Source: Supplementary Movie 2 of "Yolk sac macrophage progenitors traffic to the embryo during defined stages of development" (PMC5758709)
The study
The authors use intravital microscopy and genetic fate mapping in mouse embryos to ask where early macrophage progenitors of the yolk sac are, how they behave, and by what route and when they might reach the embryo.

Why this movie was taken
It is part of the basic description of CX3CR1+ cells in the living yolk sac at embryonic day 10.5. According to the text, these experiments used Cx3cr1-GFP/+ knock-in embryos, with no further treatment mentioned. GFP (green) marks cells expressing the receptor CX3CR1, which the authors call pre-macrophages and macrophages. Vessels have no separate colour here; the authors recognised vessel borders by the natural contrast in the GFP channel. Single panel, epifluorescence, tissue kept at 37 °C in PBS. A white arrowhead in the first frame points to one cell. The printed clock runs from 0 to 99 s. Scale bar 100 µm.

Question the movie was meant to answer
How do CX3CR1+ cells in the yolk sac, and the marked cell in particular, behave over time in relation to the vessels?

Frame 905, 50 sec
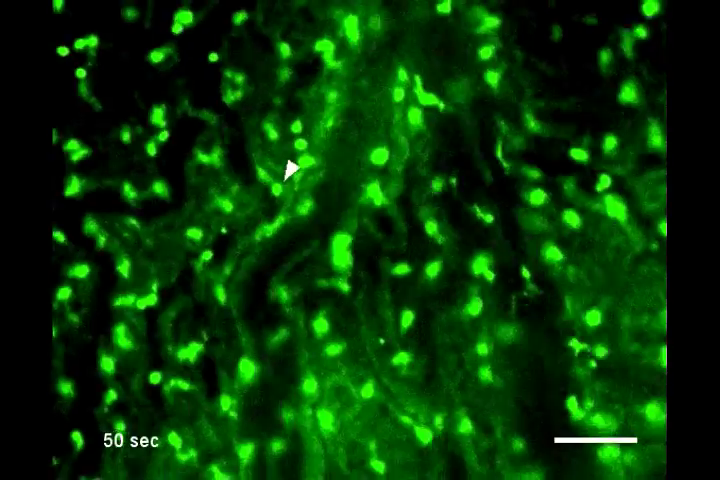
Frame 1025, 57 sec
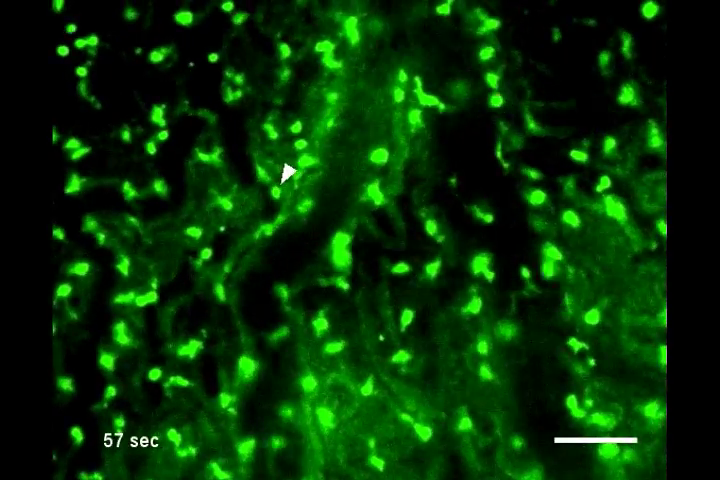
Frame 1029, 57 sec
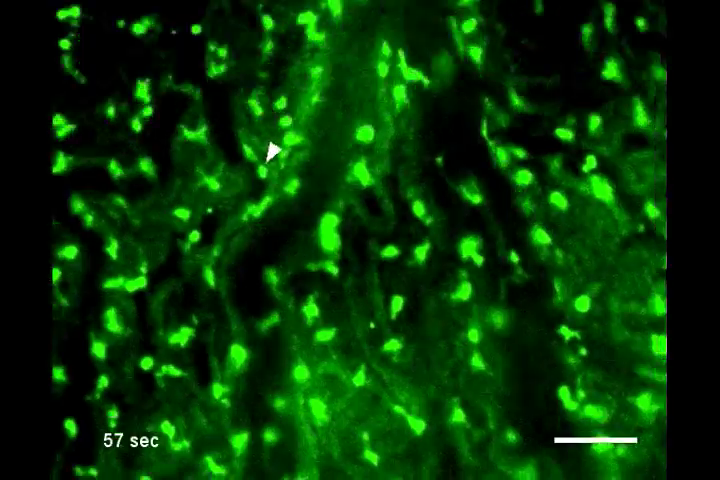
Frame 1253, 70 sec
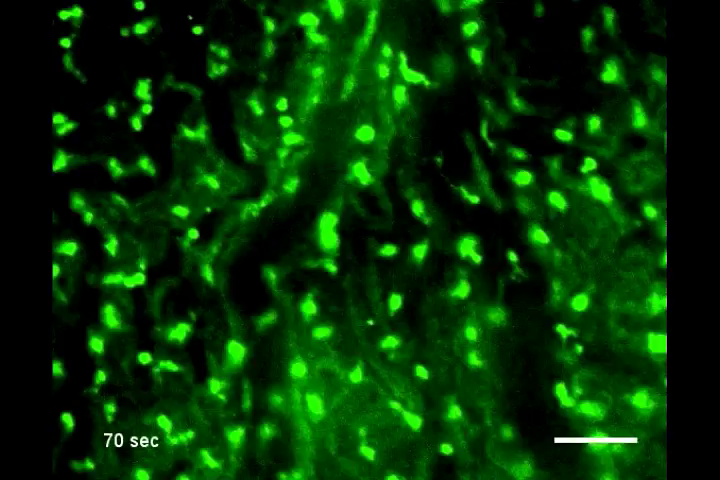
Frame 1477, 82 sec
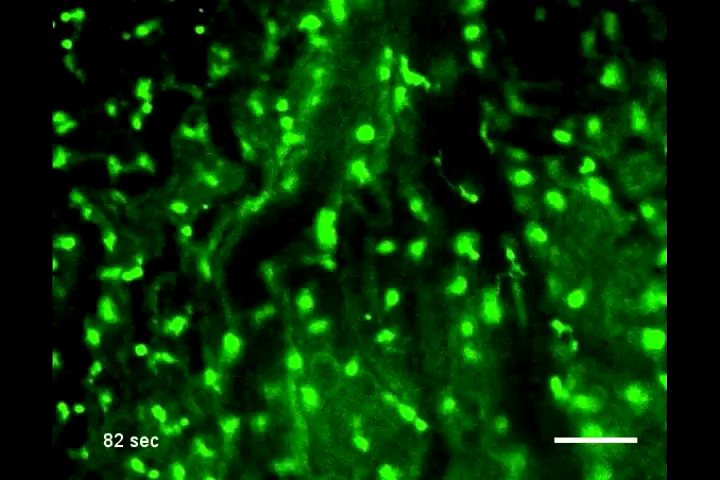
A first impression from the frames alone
The marked cell creeps off with growing steps before it is swept away. Seen: the marked cell slips about 2, 6 and 18 µm over successive two-second steps, elongates slightly, reaches the vessel edge by 65 s, then leaves the field in about 1.5 s. Inference: a sudden loss of a plug would probably give one jump. A gradual, speeding escape fits progressive failure of adhesive contacts, or a deformable cell being squeezed through a tapering outlet. It could also be a cell moving into faster flow. The time course of release may tell these apart.

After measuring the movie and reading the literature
A stuck cell slides slowly before washing away
In one recorded event, a macrophage precursor parked beside another macrophage in a mouse yolk sac slipped slowly for many seconds, then faster and faster over about 7 s, before the main bloodstream carried it off; what had been holding it was not tested.

What held this cell cannot be decided here: there is no adhesion blockade, no vessel-wall marker and no measure of flow inside the side branch. What can be measured is how one cell left.

The movie follows a round CX3CR1+ cell that stops beside an elongated, stationary macrophage near a large yolk sac vessel, stays for about 40 s and is then carried away. The reader saw it leave in growing steps, and that holds. After correction for drift, including a field jump of about 20 px at 57 s, it moves 2.7, 8.5 and 15.7 µm in successive two-second windows and 24 µm in the next 1.6 s. Speed rises from 1.5 to about 13 µm/s. A gradual curve fits better than one sudden onset, though several gradual curves fit almost equally and 16% of steps go backward. Slip of about 0.24 µm/s against three neighbours is present from about 39 s. It then leaves at 53-293 µm/s. Elongation is marginal.

The movie holds a comparison. At 16 s another round cell leaves the same spot on the same path at about 42-47 µm/s, or 30-90 allowing one image of timing error, where the marked cell made 6.5-8.6. Flow streaks in the large vessel were not detectably weaker later (4 against 7 streaks, p 0.53), but that test is weak. The marked cell was therefore probably held back. The other cell also went faster further along, so part of the acceleration is position. This is 1 of 1 comparison cells.

A heartbeat share is undecided. The creep carries about 0.6 µm at the tissue's beat, about half of what simulated beat-locked jumps give, but an equal peak lies at 0.6-0.7 Hz, two of three sub-windows are not significant, and the beat is there during the slow slip too. A passing cell reaches the marked one at final sweep-off, which may have helped only then.

Movie 1 shows a second graded departure, measured less well; Movies 3 and 6 gave no release to test.

The source paper reports transient re-adhesion and rolling speeds. I found no release course in its text, Fig. 1, Fig. 3, Supplementary Fig. 1 or the review passages read. A shear-adhesion model describes speed-up above a threshold.

Conclusion: the observation is real. Slow, held-back sliding into faster flow is the best reading; adhesive failure is plausible and untested. It is a well-resolved single case of a known kind.

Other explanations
1. Progressive loss of adhesive bonds as the sole cause of acceleration, 0.2: fits early slip; not separable from entry into faster flow.
2. Velocity gradient alone, 0.1: the one free cell was several times faster on the path; stays open if branch flow was lower at 63 s.
3. Squeezing through a tapered outlet, 0.1: elongation marginal; another cell passed in about 1 s.
4. Active crawling or crossing of the wall, 0.05: no wall marker; the late speeds (6-15 µm/s) are fast for crawling.
Possible modifiers, not exclusive. Heartbeat: tissue beats at 1.25-1.34 Hz. Against neighbours the creep carries 0.58-0.63 µm at 1.26 Hz (p 0.001-0.004), simulated beat-locked jumps 1.19 µm. Against it: equal peak at 0.6-0.7 Hz, no significance in 2 of 3 sub-windows, 0.49 µm already during slow slip, and neighbours show residual beat. Undecided. Collision: a bright cell reaches the marked one in the image when it is swept off, 1 event; cannot cause the earlier creep. Field jump at 57 s: may have disturbed the preparation, though slip began before it.

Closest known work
PMC5758709 (passages and figures opened), nearest: same movie, reports transient re-adhesion and rolling speeds. What is left as new is only the time course of one release and the comparison with one other cell.
PMC7013535 (passages opened): model of cells in shear, held or rolling, speeding up above an upper shear threshold, with speed there near 8 µm/s; theory, not a single release in an embryo.
PMC8222393 (passages opened): tumour-cell arrest and extravasation in zebrafish embryos; no release kinetics in those passages.
PMC8230032, PMC4474963: search results only, neutrophil tethers and rolling.
Seven searches gave no release time course for a yolk sac progenitor; titles and abstracts of open papers only.

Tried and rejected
First tracking locked on to the clock text, redone. Tracks before frame 1030 in a check merge with the neighbouring macrophage and were not used; a check uses a fixed box instead. First duplicate threshold too low, corrected. Search for more passing cells along the path gave only frames 292-301; signals at 640-690 come from field jumps or the arrow. The increment periodogram (p 0.0075 at 1.28 Hz) was not taken as proof, since neighbours keep a residual beat. The streak at 1168 looked like backward motion; an oncoming cell at 1165 explains it better. Flow comparison 16 s against 63 s: no difference, underpowered.

